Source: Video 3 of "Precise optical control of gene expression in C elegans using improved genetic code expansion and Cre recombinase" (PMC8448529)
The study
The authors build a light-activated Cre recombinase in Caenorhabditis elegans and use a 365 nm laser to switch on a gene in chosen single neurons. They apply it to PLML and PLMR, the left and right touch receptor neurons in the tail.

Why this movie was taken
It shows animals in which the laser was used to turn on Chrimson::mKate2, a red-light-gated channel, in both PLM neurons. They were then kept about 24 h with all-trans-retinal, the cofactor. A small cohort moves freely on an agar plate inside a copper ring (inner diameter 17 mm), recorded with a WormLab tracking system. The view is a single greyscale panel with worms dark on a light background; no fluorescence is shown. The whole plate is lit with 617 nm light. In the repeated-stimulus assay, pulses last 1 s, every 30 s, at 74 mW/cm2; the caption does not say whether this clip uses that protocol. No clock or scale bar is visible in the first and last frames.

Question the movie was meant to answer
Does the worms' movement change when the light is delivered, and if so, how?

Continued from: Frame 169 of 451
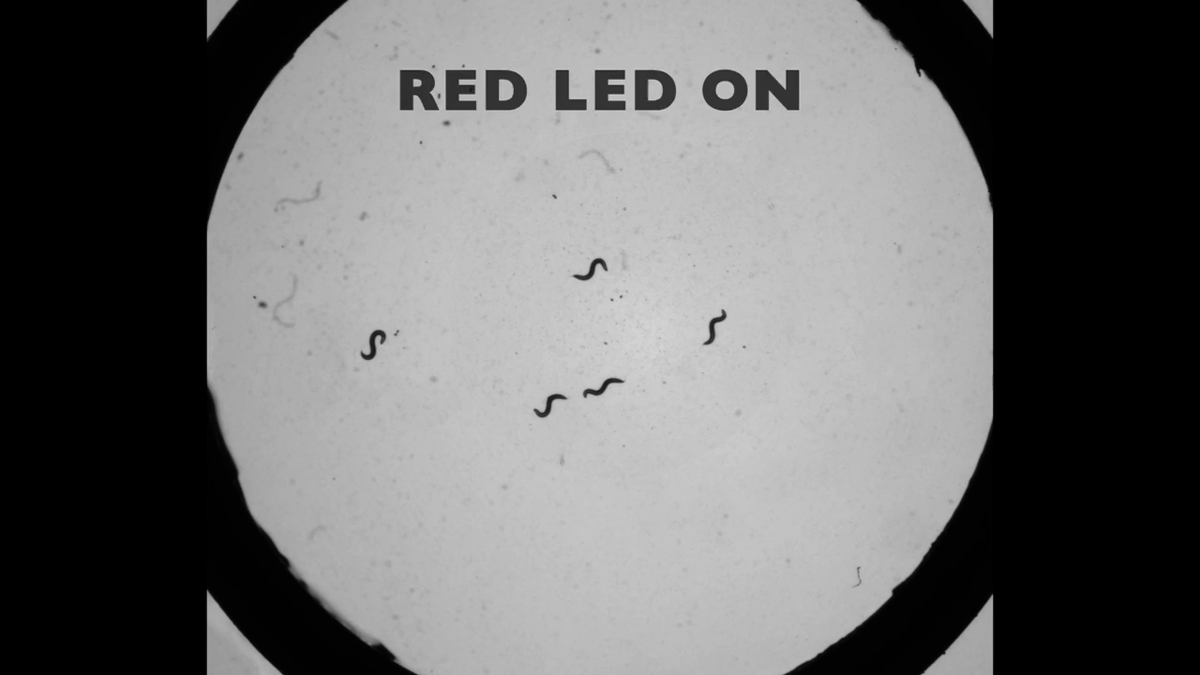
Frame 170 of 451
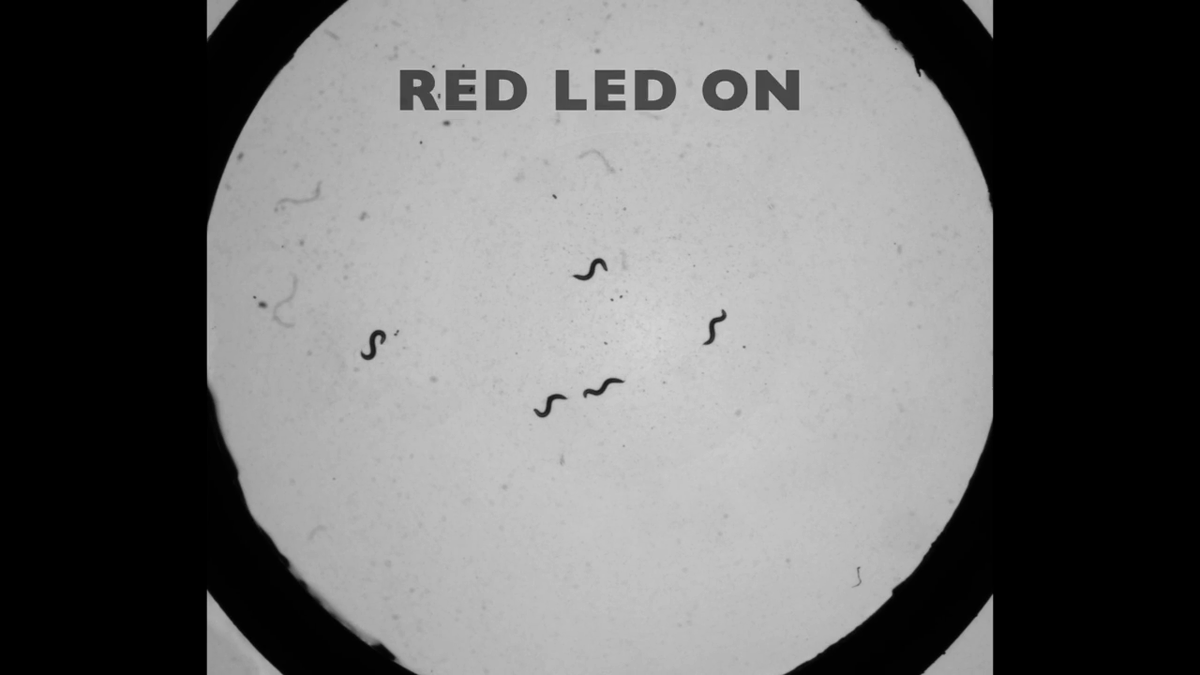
The worms show no visible progress over this single-frame interval: all five, including the recently uncoiled one, keep their positions and bends while only the LED caption fades. If each countdown digit lasted a second, this is only a few hundredths of a second. A simultaneous freeze of every bend in five animals is again better explained by a camera-refresh gap than by PVC and AVB losing their drive.

The hold therefore says nothing about whether PLM is still depolarised. Chrimson closes within tens to hundreds of milliseconds of light-off in other preparations, whereas touch-evoked runs can last for seconds because command interneurons and motor circuits sustain the new state. If the light has ended, continued advance at the next refreshes would suggest such persistence, while a quick return to slow creeping would suggest that the run depends on ongoing PLM input. The fading caption alone cannot date light-off.

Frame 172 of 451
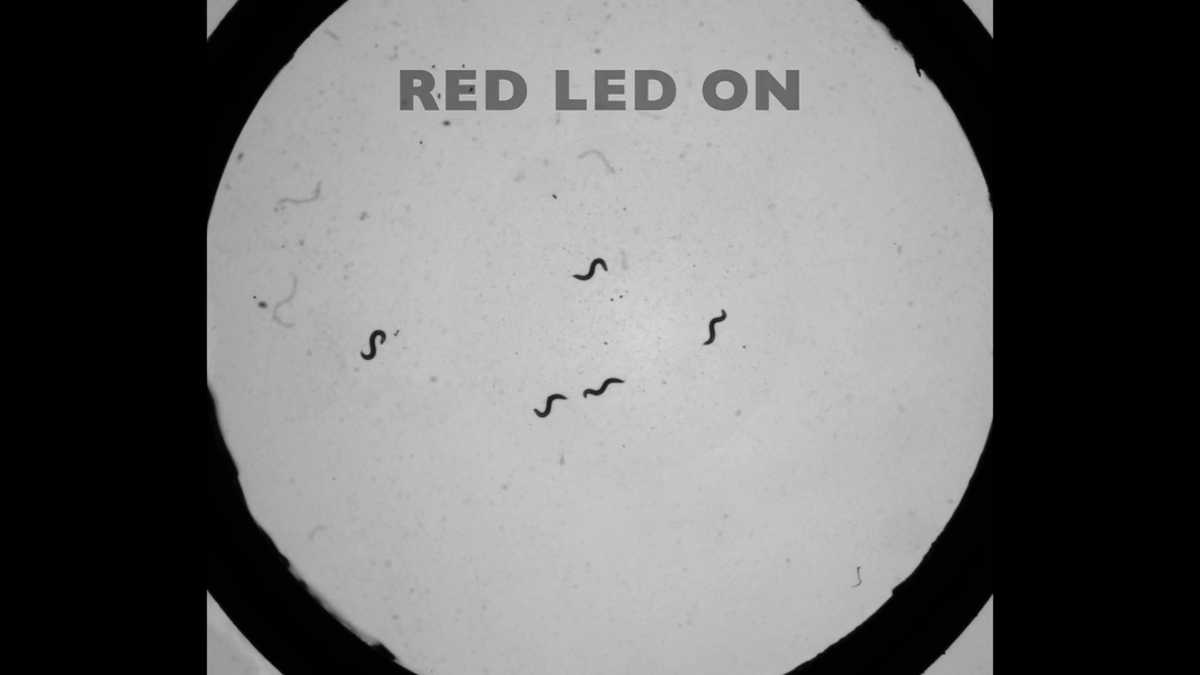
The worms show no resolvable progress: all five, including the recently uncoiled one, keep the same positions and bends while only the LED caption fades further. The hold is no longer than the earlier gaps between steps, so it still fits the recording's slow refresh and does not show PVC and AVB losing their drive, or the worms pausing.

This leaves open whether the run outlasts PLM depolarisation. The refresh spacing also limits what can be learned about timing, because PLM-to-muscle signalling probably takes less time than one or two such gaps, so neither the onset nor the end of the escape can be dated closely. The next shared step matters more: an advance as large as the earlier ones would mean forward drive persists, and a smaller one would suggest it is already fading.

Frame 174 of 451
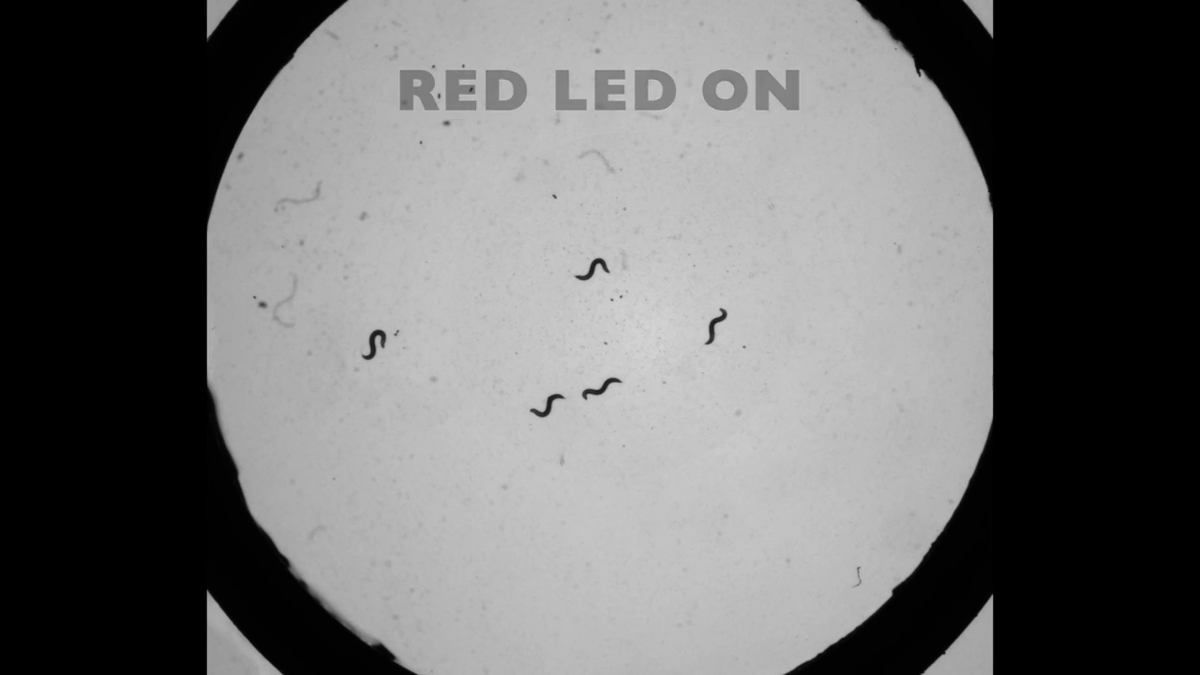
Forward drive is still holding. The four worms that were open from the start each slide another 4 to 5% of a body length along their existing headings, about as far as in earlier steps except for a somewhat smaller gain in the far-side worm, and then hold again. The lower pair still travel the same way, one behind the other, and none reverses. Bends are kept as each body advances, as expected if B-type motor neurons, driven by AVB and PVC, are still passing the wave from head to tail.

The recently uncoiled worm slides along its own S by about 6% of its length, the largest gain of the five.

The steps recur at a nearly constant spacing, supporting slow camera refresh over stop-and-go crawling. The agar has stayed slightly brighter since the first large step, which suggests that the light is still on. If so, PLM is probably still depolarised, and this stretch does not yet test whether the run outlasts it.

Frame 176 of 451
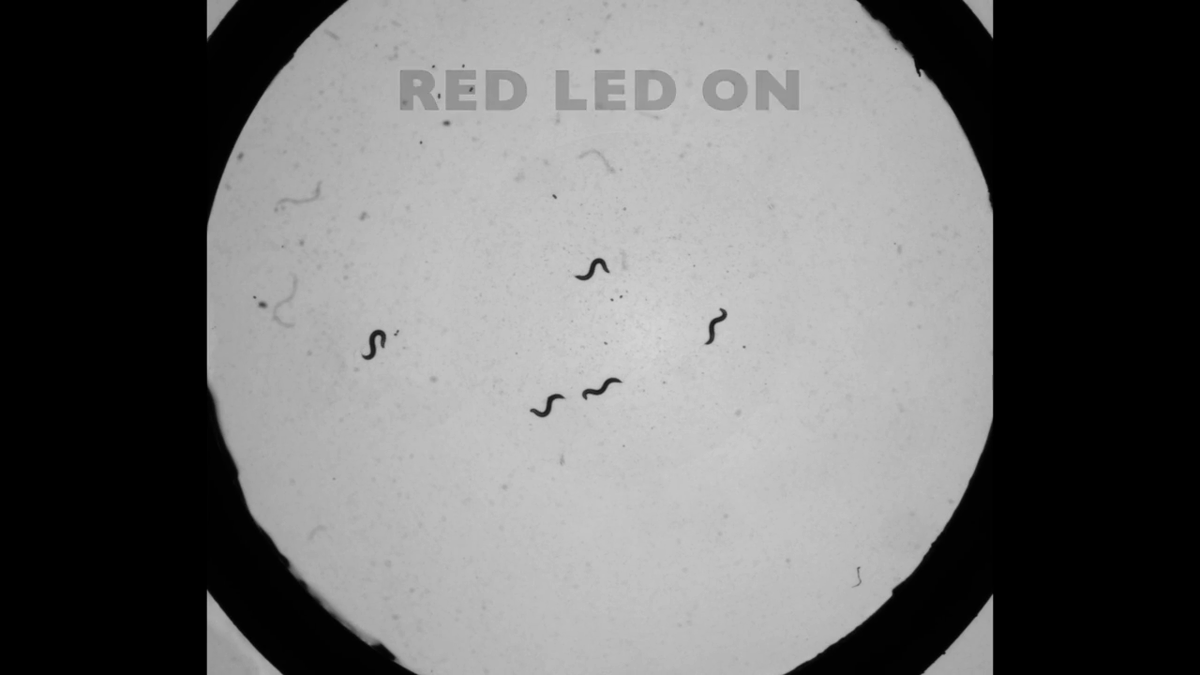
The worms show no resolvable progress: all five, including the recently uncoiled one, keep the same positions and bends while only the LED caption fades. This hold is again brief enough to be a gap between camera refreshes, so it does not show B-type motor neurons losing their rhythm or PVC and AVB withdrawing forward drive.

The last measured state therefore stands: all five worms, including the one that began coiled, were still advancing well above their baseline pace. A run sustained by the command circuit and one that still needs Chrimson current in PLM remain equally possible, and the next shared steps will have to separate them by whether they stay as large or shrink toward baseline creeping.

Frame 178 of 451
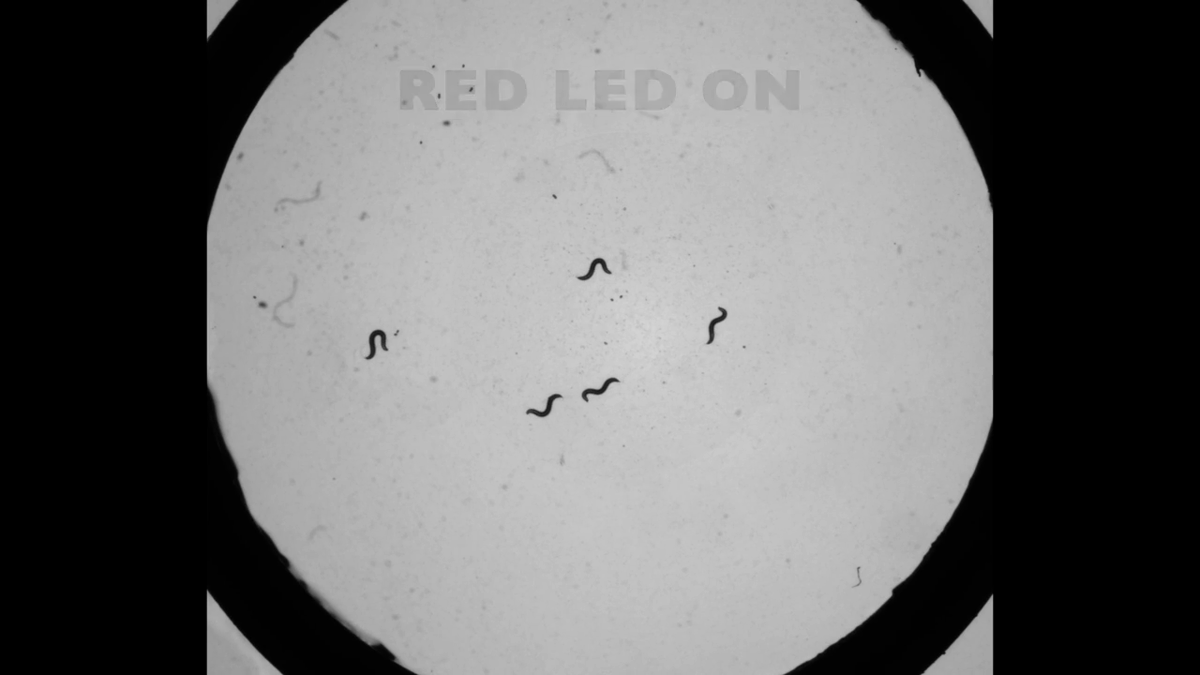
Forward drive is still holding, with no sign of fading. The four worms that were open from the start advance together by another 4 to 7% of a body length, about as far as in earlier steps, and then hold again, as expected of the slow camera refresh. The central worm draws its tail in behind its bend, and both of the lower pair keep their heading, the follower's rear tip pulling in. None backs up, consistent with AVB and PVC keeping B-type motor neurons active while the reversal circuit stays quiet.

The recently uncoiled worm makes its largest step yet, about 7% of its length. Its front end lengthens down past its bend while the tail's hook is drawn out, turning its S into an arch. The trailing end tapers and follows the track already laid down, so this is very probably forward crawling with a body-wide wave.

Undiminished steps fit either continuing PLM depolarisation or a run the command circuit sustains.

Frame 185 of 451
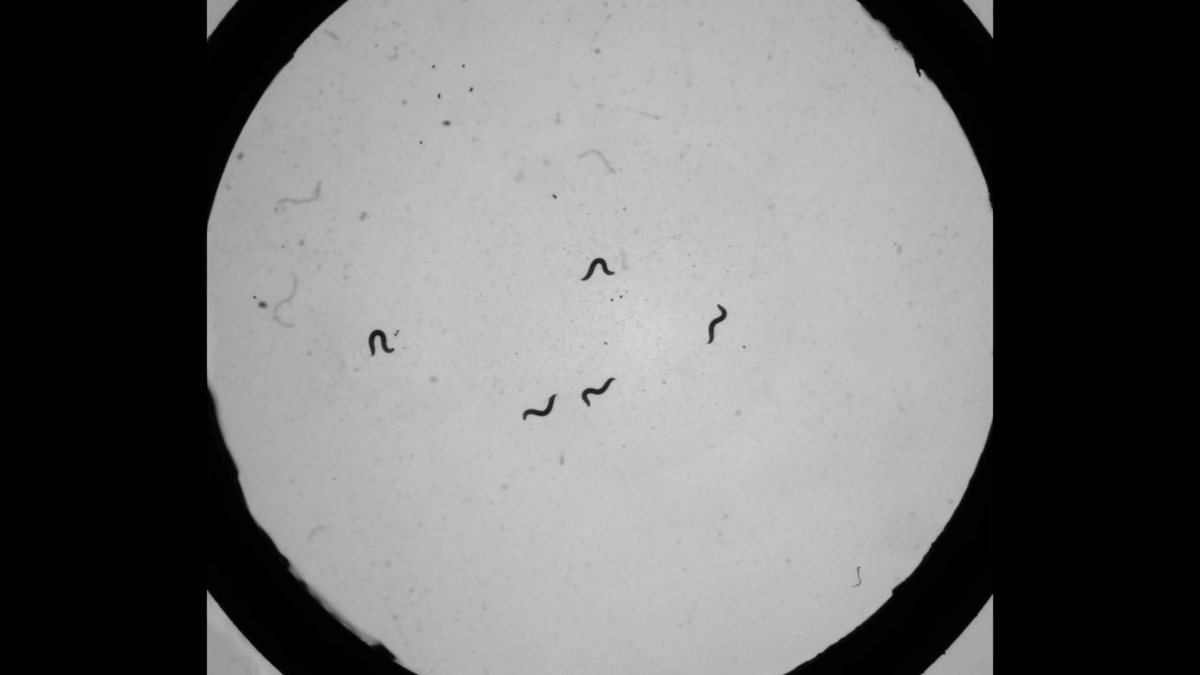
Forward drive remains strong in three worms as the LED caption disappears, but it is already easing in the other two. Over two more shared steps the lower pair and the uncoiled worm each gain about a tenth of a body length or more, as before. The central worm's steps shrink by about a third, and the far-side worm's by more than half. None reverses, as expected if AVB and PVC keep B-type motor neurons active while AVA and AVD stay quiet. The leader of the lower pair moves away while its follower draws its tail in and deepens its front bend.

One limb of the uncoiled worm's arch shortens while the other lengthens and its tip flicks outward, probably head muscles starting a new bend.

Whether the run outlasts the stimulus is still open. The caption vanished only about a fifth of a second ago, and the agar is still slightly brighter than before, so the light is probably still on. If so, the early easing in two animals is not simply Chrimson closing; a weaker or adapting PLM drive, or a lower state of arousal, could explain it.

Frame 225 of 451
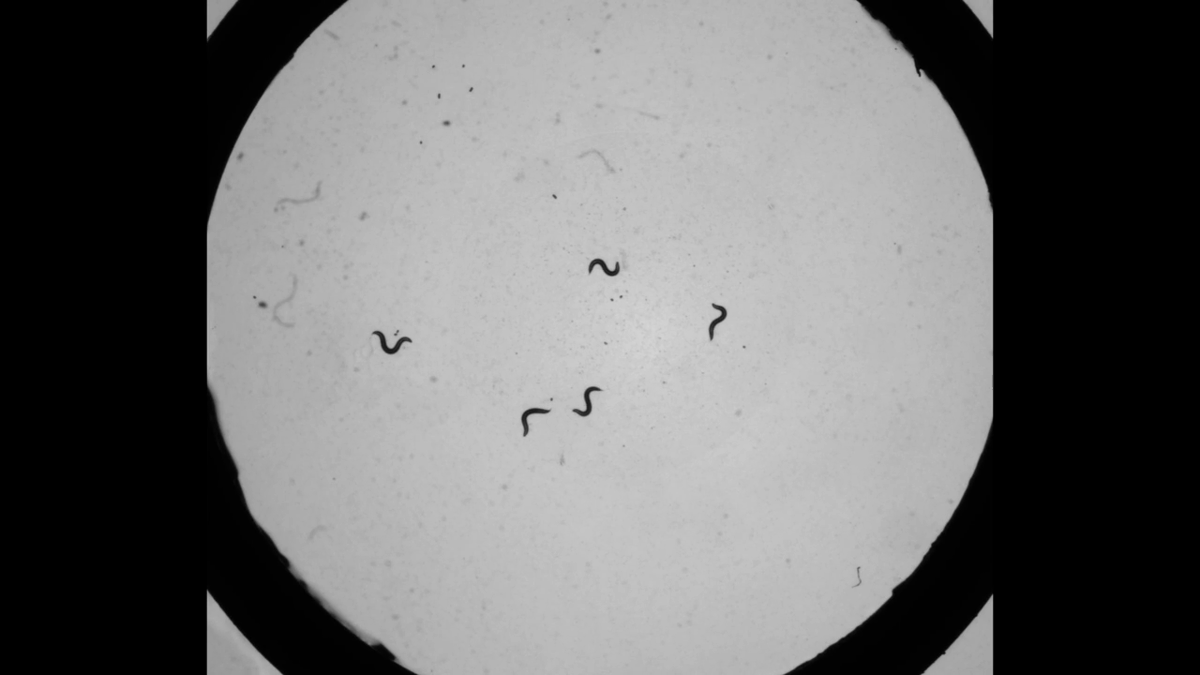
The run outlasts the caption in every worm, but its strength now differs between animals. The slight brightening of the agar fades early in this interval, so the light has probably just gone off. In the first half the uncoiled worm slides from an arch into an open S at about 0.45 mm/s, the lower pair advance at over 0.3 mm/s with the leader swinging its front end down, and the central worm draws its tail in over its arch at about 0.2 mm/s. In the second half the uncoiled worm and the leader slow to roughly half and the central worm by a fifth, while the follower does not slow at all. The far-side worm gains only about a tenth of a body length in all, still faster than it crept before. None reverses.

Chrimson should close within tens of milliseconds (PMC5931537), yet every worm except the far-side one still moves at 0.14 mm/s or more. The run is therefore probably carried by command interneurons and B-type motor neurons, relaxing at a different rate in each animal. Residual PLM depolarisation could add to it briefly.

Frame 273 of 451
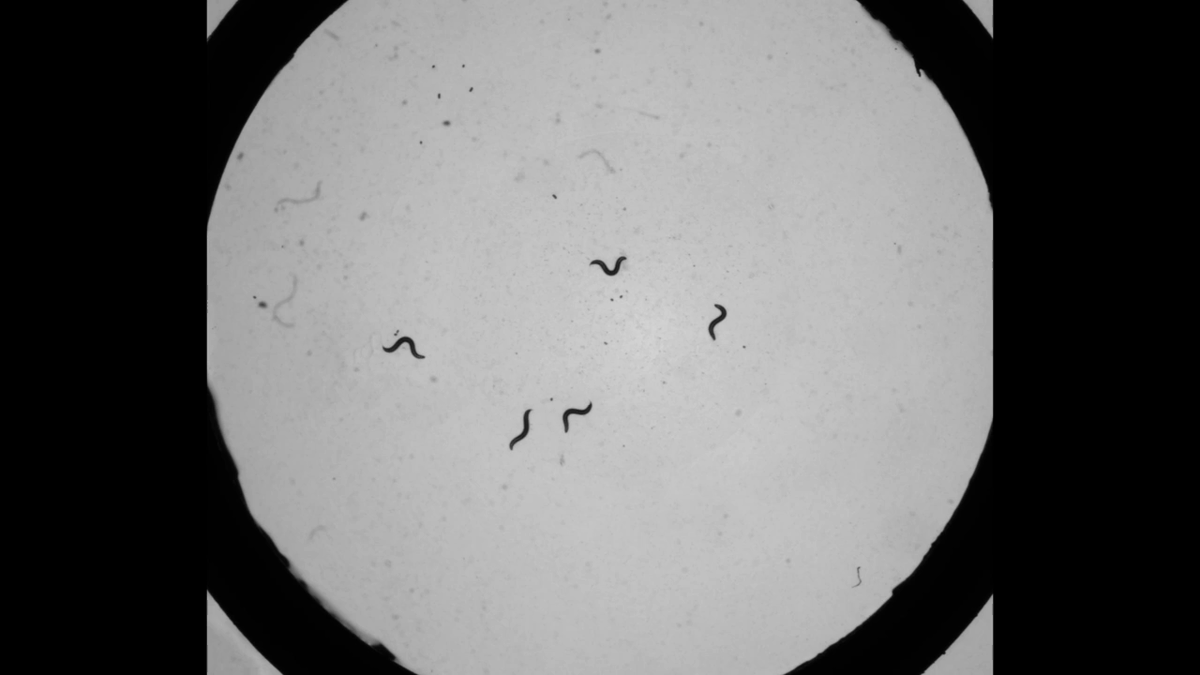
The cohort now splits: forward drive continues in four worms, while the far-side worm switches into a reversal. That worm first creeps forward, then late in the interval its tail pushes out behind it, its head is pulled back and its front bend is re-formed. It loses about a tenth of a body length in roughly 0.4 s, so AVA, AVD and A-type motor neurons have probably taken over. Nothing touches it, and the light has probably been off for more than two seconds, so this looks like a spontaneous reversal and marks the end of its escape.

The uncoiled worm and the leader of the lower pair each gain about 40% of a body length, and the follower about half. At roughly 1.6 seconds for this stretch, they travel at 0.25 to 0.33 mm/s, still several times baseline and, in the follower, undiminished since the light. The central worm gains about a sixth.

The uncoiled worm slides through a bend that stays nearly fixed on the agar as its leading end turns into a new one. That is efficient crawling, with B-type motor neurons passing each bend tailward so that the body pushes against the substrate. Such a long run probably reflects persistent activity in AVB, PVC and the motor circuit after Chrimson closes.

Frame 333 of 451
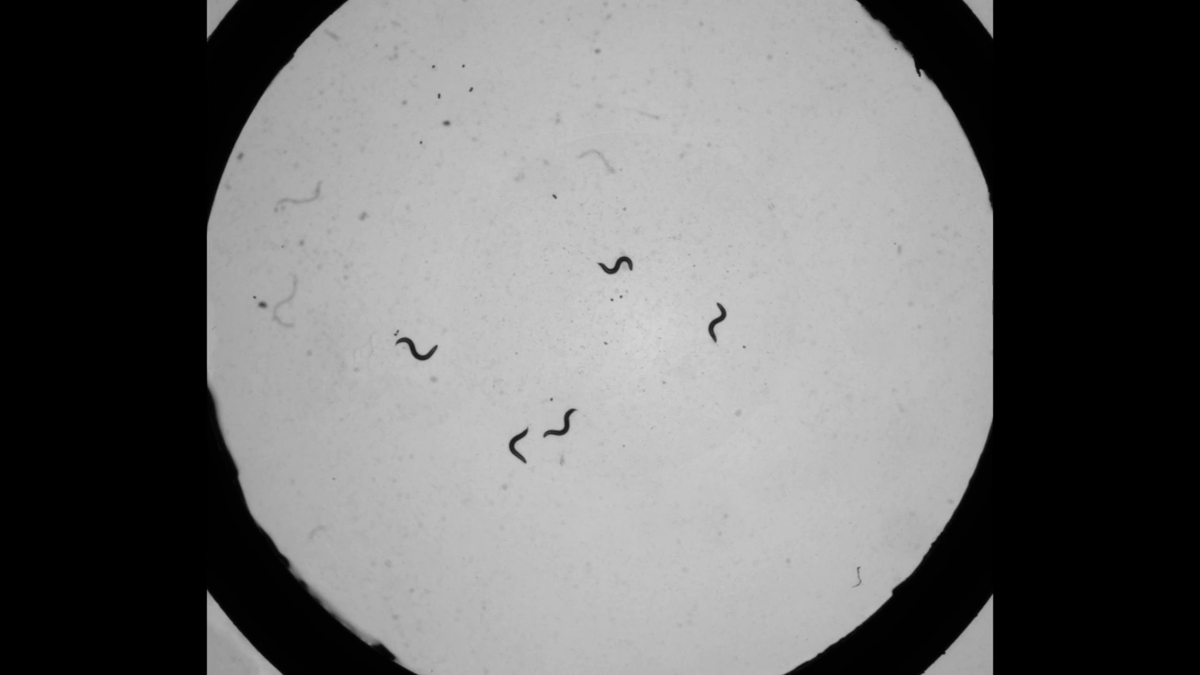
Forward drive is easing slowly in the four running worms but has not returned to baseline. The lower pair each gain about 40% of a body length, the uncoiled worm about 30% and the central worm just under a quarter, or roughly 0.2 mm/s in the first three and 0.12 mm/s in the central worm. That is slower than over the preceding interval for all but the central worm, yet still well above the pre-light pace. The leader slows most, to about half its starting speed by the end.

The far-side worm finishes its reversal within the first half second, losing another twentieth of a body length, then stays almost still and only begins to edge forward again near the end. Its reversal circuit has switched off without an omega turn following, so it keeps its heading.

Undulation remains intact. Trailing ends follow the bends laid down ahead, while leading ends start new ones: the central worm's tip curls over and the lower leader's front swings the opposite way. In these four worms B-type motor neurons are probably still propagating the waves.

The caption vanished about five seconds ago and the light probably soon after, so Chrimson should long since be closed. That favours persistent command-circuit activity that wanes at different rates per animal.

